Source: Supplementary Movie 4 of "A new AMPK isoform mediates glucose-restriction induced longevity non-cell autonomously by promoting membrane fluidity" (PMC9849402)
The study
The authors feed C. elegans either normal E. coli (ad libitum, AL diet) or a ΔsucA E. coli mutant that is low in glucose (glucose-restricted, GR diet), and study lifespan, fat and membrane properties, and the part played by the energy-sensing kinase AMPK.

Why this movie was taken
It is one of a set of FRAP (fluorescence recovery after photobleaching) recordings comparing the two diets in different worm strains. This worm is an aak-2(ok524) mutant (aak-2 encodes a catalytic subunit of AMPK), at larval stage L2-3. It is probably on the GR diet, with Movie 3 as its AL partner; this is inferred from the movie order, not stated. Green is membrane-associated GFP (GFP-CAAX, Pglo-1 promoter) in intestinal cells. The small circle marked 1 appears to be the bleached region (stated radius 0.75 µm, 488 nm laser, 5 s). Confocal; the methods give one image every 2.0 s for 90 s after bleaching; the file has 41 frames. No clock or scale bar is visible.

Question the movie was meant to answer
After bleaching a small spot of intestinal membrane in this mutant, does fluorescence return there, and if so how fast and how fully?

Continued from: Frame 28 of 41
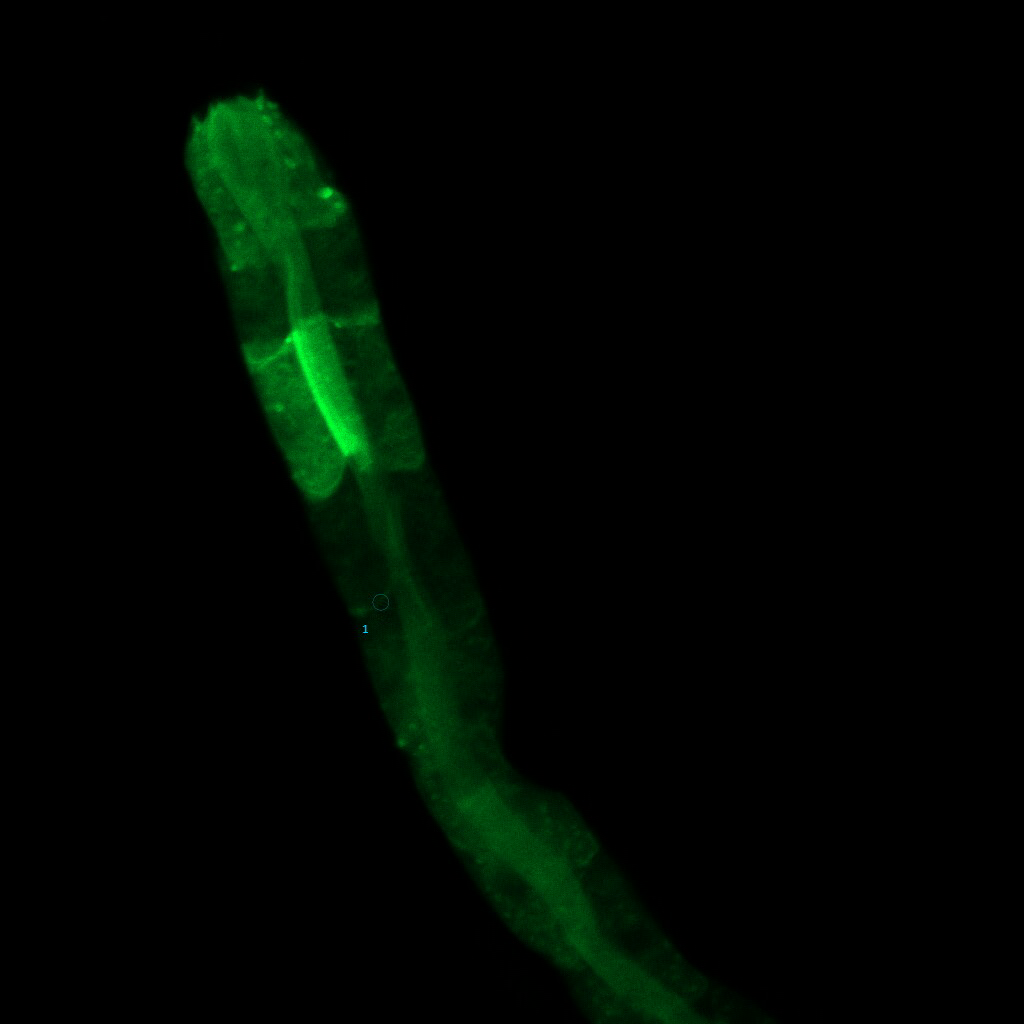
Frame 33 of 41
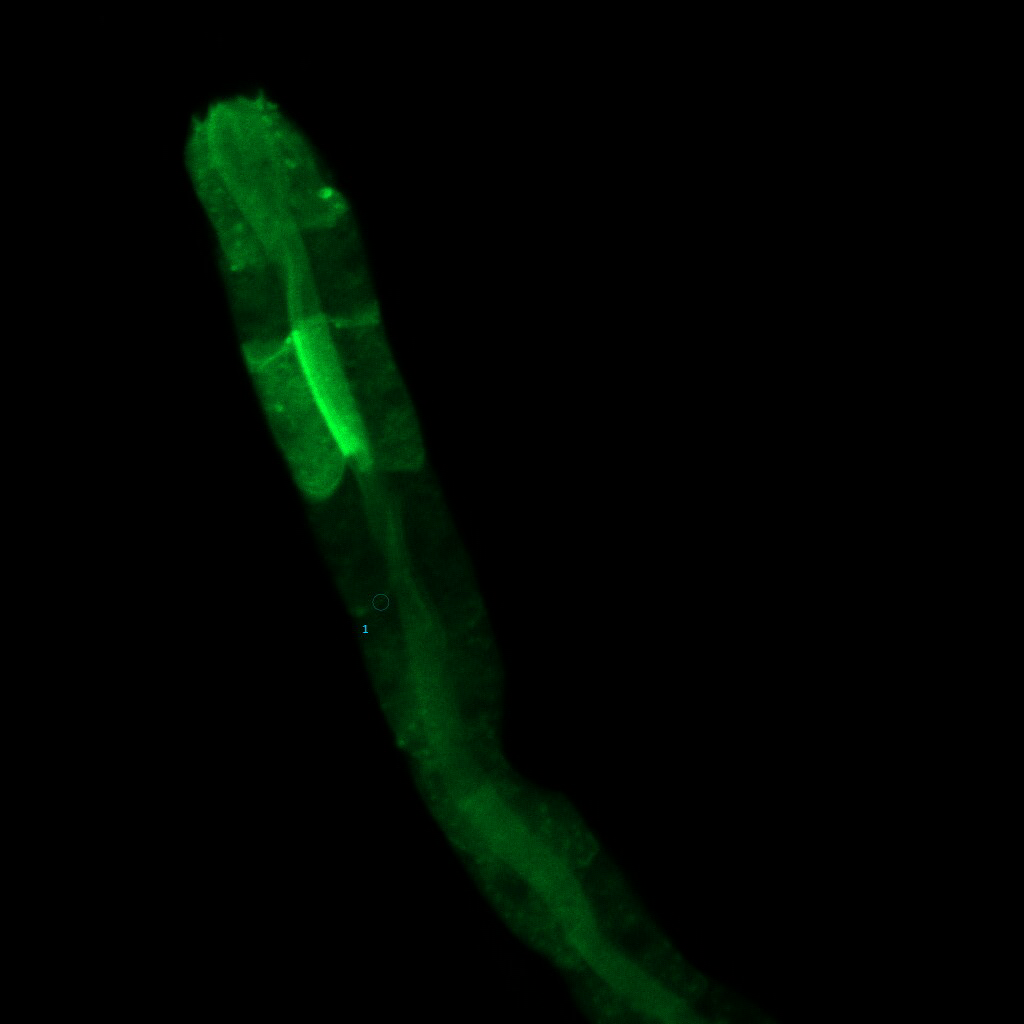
The bleached zone is approaching a balance with its surroundings: the circle gained only about two per cent of its lost signal between 40 and 50 s and stands just under half. A thin, dim border can still be followed in averaged frames from the body-wall stub through the circle to the lumen, but it has not grown more distinct.

Inside and just outside the circle, label is now about equally depleted, at roughly half the starting level, while gut a few micrometres farther off is less depleted. Net movement inward should then be slow even for mobile molecules, because label has to come from farther away. A shortfall of this kind is what the wide bleach alone could produce, so it is not good evidence for an immobile fraction, although one cannot be excluded.

The body-wall stub has become slightly dimmer and more compact without a clear gain next to it, so a small tilt or focus shift at the fold is likely. Brighter cells toward the head are steady, so fading there is negligible. Without matched worms on the other diet, none of this can be assigned to diet or AMPK loss.

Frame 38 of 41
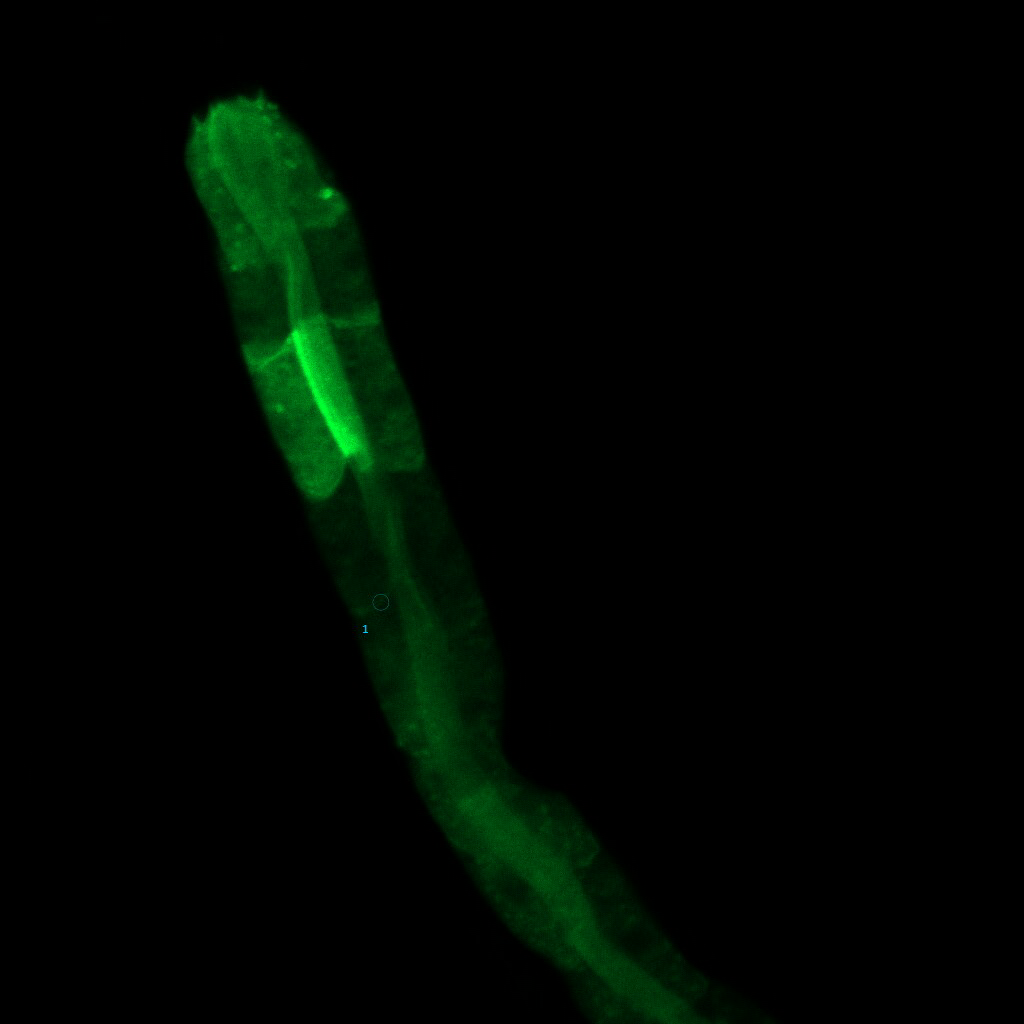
The bleached membrane is still refilling, but only just: about 60 s after the bleach the circle has regained close to half of its lost signal, a few per cent more than 10 s earlier. The restored border remains thin and dim across the circle, and the haze on both sides of it has risen along with it.

The body-wall stub has faded and become more diffuse, while the stretch between stub and circle is slightly brighter than it was. Diffusion of label from the stub into the neighbouring membrane would do this and would weaken the idea that the stub is a fixed pool. The change is small, though, and the border has shifted by a few tenths of a micrometre since the baseline, so part of it may be focus.

The apical membrane near the border has gained little, and cytoplasm at the same distance from the bleach has ended at nearly the same level. That fits a broad zone filling slowly from outside better than a barrier in one membrane. Brighter cells toward the head stay steady. At 2 s per image only about 6 s remain, too little to establish a true plateau.

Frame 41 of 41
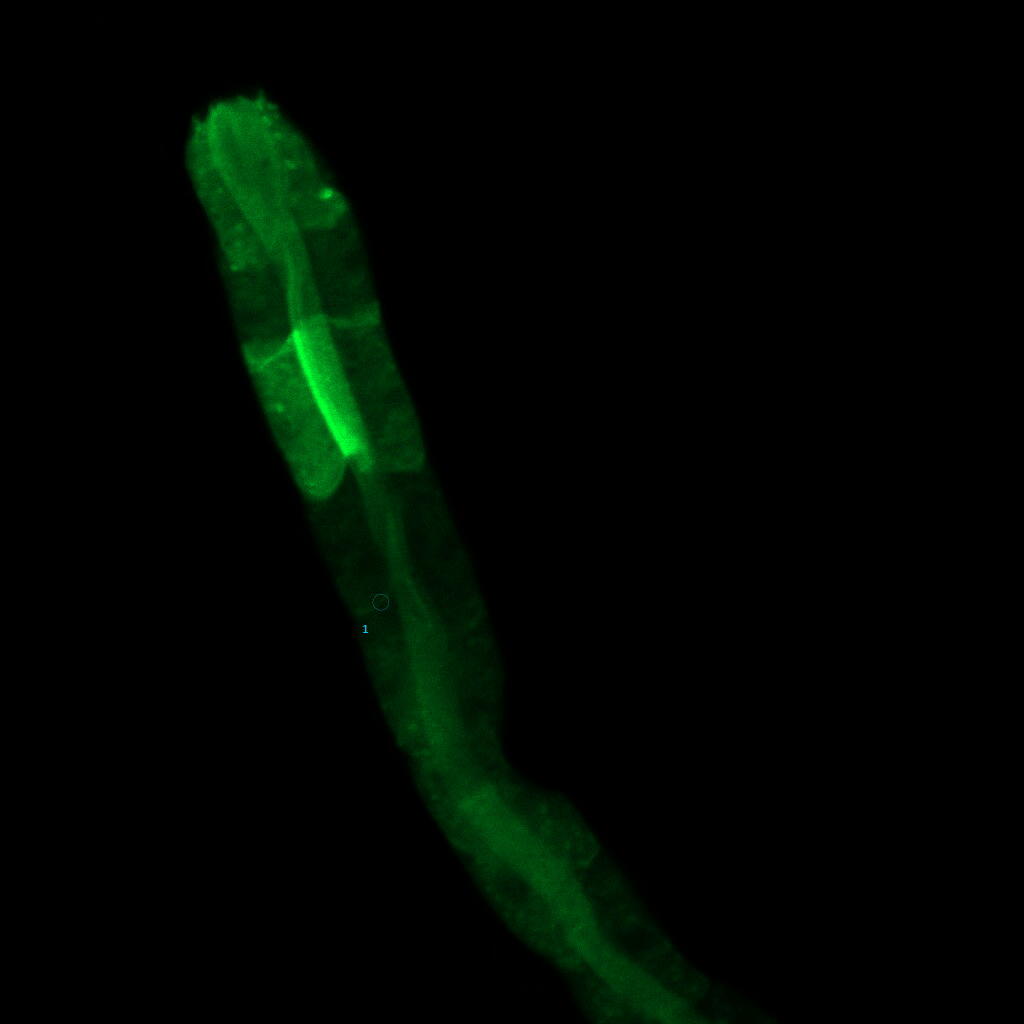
The bleached lateral membrane ends the recording, about 66 s after the bleach, with roughly half of the lost fluorescence back at the circle. A thin, faint line of GFP-CAAX continues from the stub where lateral meets basal membrane into the circle, and averaged frames carry it on to the apical membrane, so the border has probably rejoined at low contrast. Diffuse label on both sides of it is also back to about half.

The rise followed a smooth, decelerating course, reaching half of its final level about 14 s after the bleach, and was still creeping up at the end. That is mobile label returning, probably by diffusion, into a zone much wider than the circle. The circle and its immediate surroundings finish almost equally depleted, so the missing half is largely accounted for by the wide bleach, and an immobile fraction is possible but not required.

The rate is not a clean measure of membrane fluidity either, since cytoplasmic or internal GFP contributes to it and the border shifted slightly. Any role for AMPK or diet needs curves from several worms, alongside AL and wild-type controls.

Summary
Intestinal cells hold GFP-CAAX in the inner leaflet of their plasma membranes, so it marks the apical surface facing the lumen and the lateral borders between cells. After bleaching, label should return mainly by diffusion along the bilayer, faster where lipids are fluid. Times assume 2 s per image.

Frames 1–7 (0–12 s) are a steady baseline: the lateral border is continuous and crosses one side of the circle. The bleach falls between frames 7 and 8. By frame 8 the circle has lost about 95 per cent of its signal, and the loss is half-complete about four circle radii out, taking in cytoplasm and part of the apical membrane. The circle then refills smoothly: about a quarter of the loss is back at 10 s, a third at 20 s, two fifths at 30 s and half at 66 s (frame 41). The border reappears from both ends, and from about 40 s a thin, dim line probably joins them. The body-wall stub brightens until about 40 s, then fades, partly perhaps through small focus shifts.

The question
Yes, fluorescence returns, partially and with no proven plateau. About half of the lost signal is regained by 66 s, with half of that gain in about 14 s; the last 10 s add only a few per cent. Frame 1 shows the labelled border, frame 8 its loss, and frames 28 to 41 a dim restored line.

Neither number measures fluidity cleanly. The circle ends level with its bleached surroundings (both near half of baseline), so the wide bleach largely accounts for the missing half, and the resolved border regained only about a third of its contrast while diffuse label regained more. A held-back fraction is possible, not shown. With the same reporter, another study's example worm recovered fully within 30 s (PMC4833288), but the bleach geometry may differ. Measured the same way, Movie 3, the presumed AL partner, regained about two fifths with a half-time near 20 s. The mutant in Movie 4 is thus not visibly slower than its partner, but that is one worm each, with different cells and some dimming in Movie 3. Movies 1 and 2, whose strain and diet are not stated, regained about 60 and 80 per cent, with half-times of 10 and 6 s. Diet and AMPK effects need several worms per group.

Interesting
1. The bleached zone fills almost as one unit. At equal distance from the circle, apical membrane and the rest of the cell end at nearly the same fraction of baseline, so nothing here points to a barrier at the apical surface. Cytoplasmic GFP or out-of-focus membrane could mask one. Smaller, weaker bleaches with z-stacks would separate the pools.

2. GFP brightness steps sharply at cell boundaries. This is clear, and fits uneven expression with no exchange of the anchored protein between cells. An unstable transgene could cause it; a single-copy insertion should even it out. In the brightest apical membrane fewer than 5 per cent of sampled points are saturated and the mean changes by only about 3 per cent, so it is a fair control for fading.

3. Many bright puncta in the cells nearest the head dim to between a fifth and a half of their starting contrast, while the brightest stays nearly constant and the diffuse GFP falls little. They could be autofluorescent gut granules, whose fluorescence can fall under blue light (PMC12610399), or endosomes; the gut there also shifts slightly in focus. Unlabelled worms, organelle markers and z-stacks would separate these.

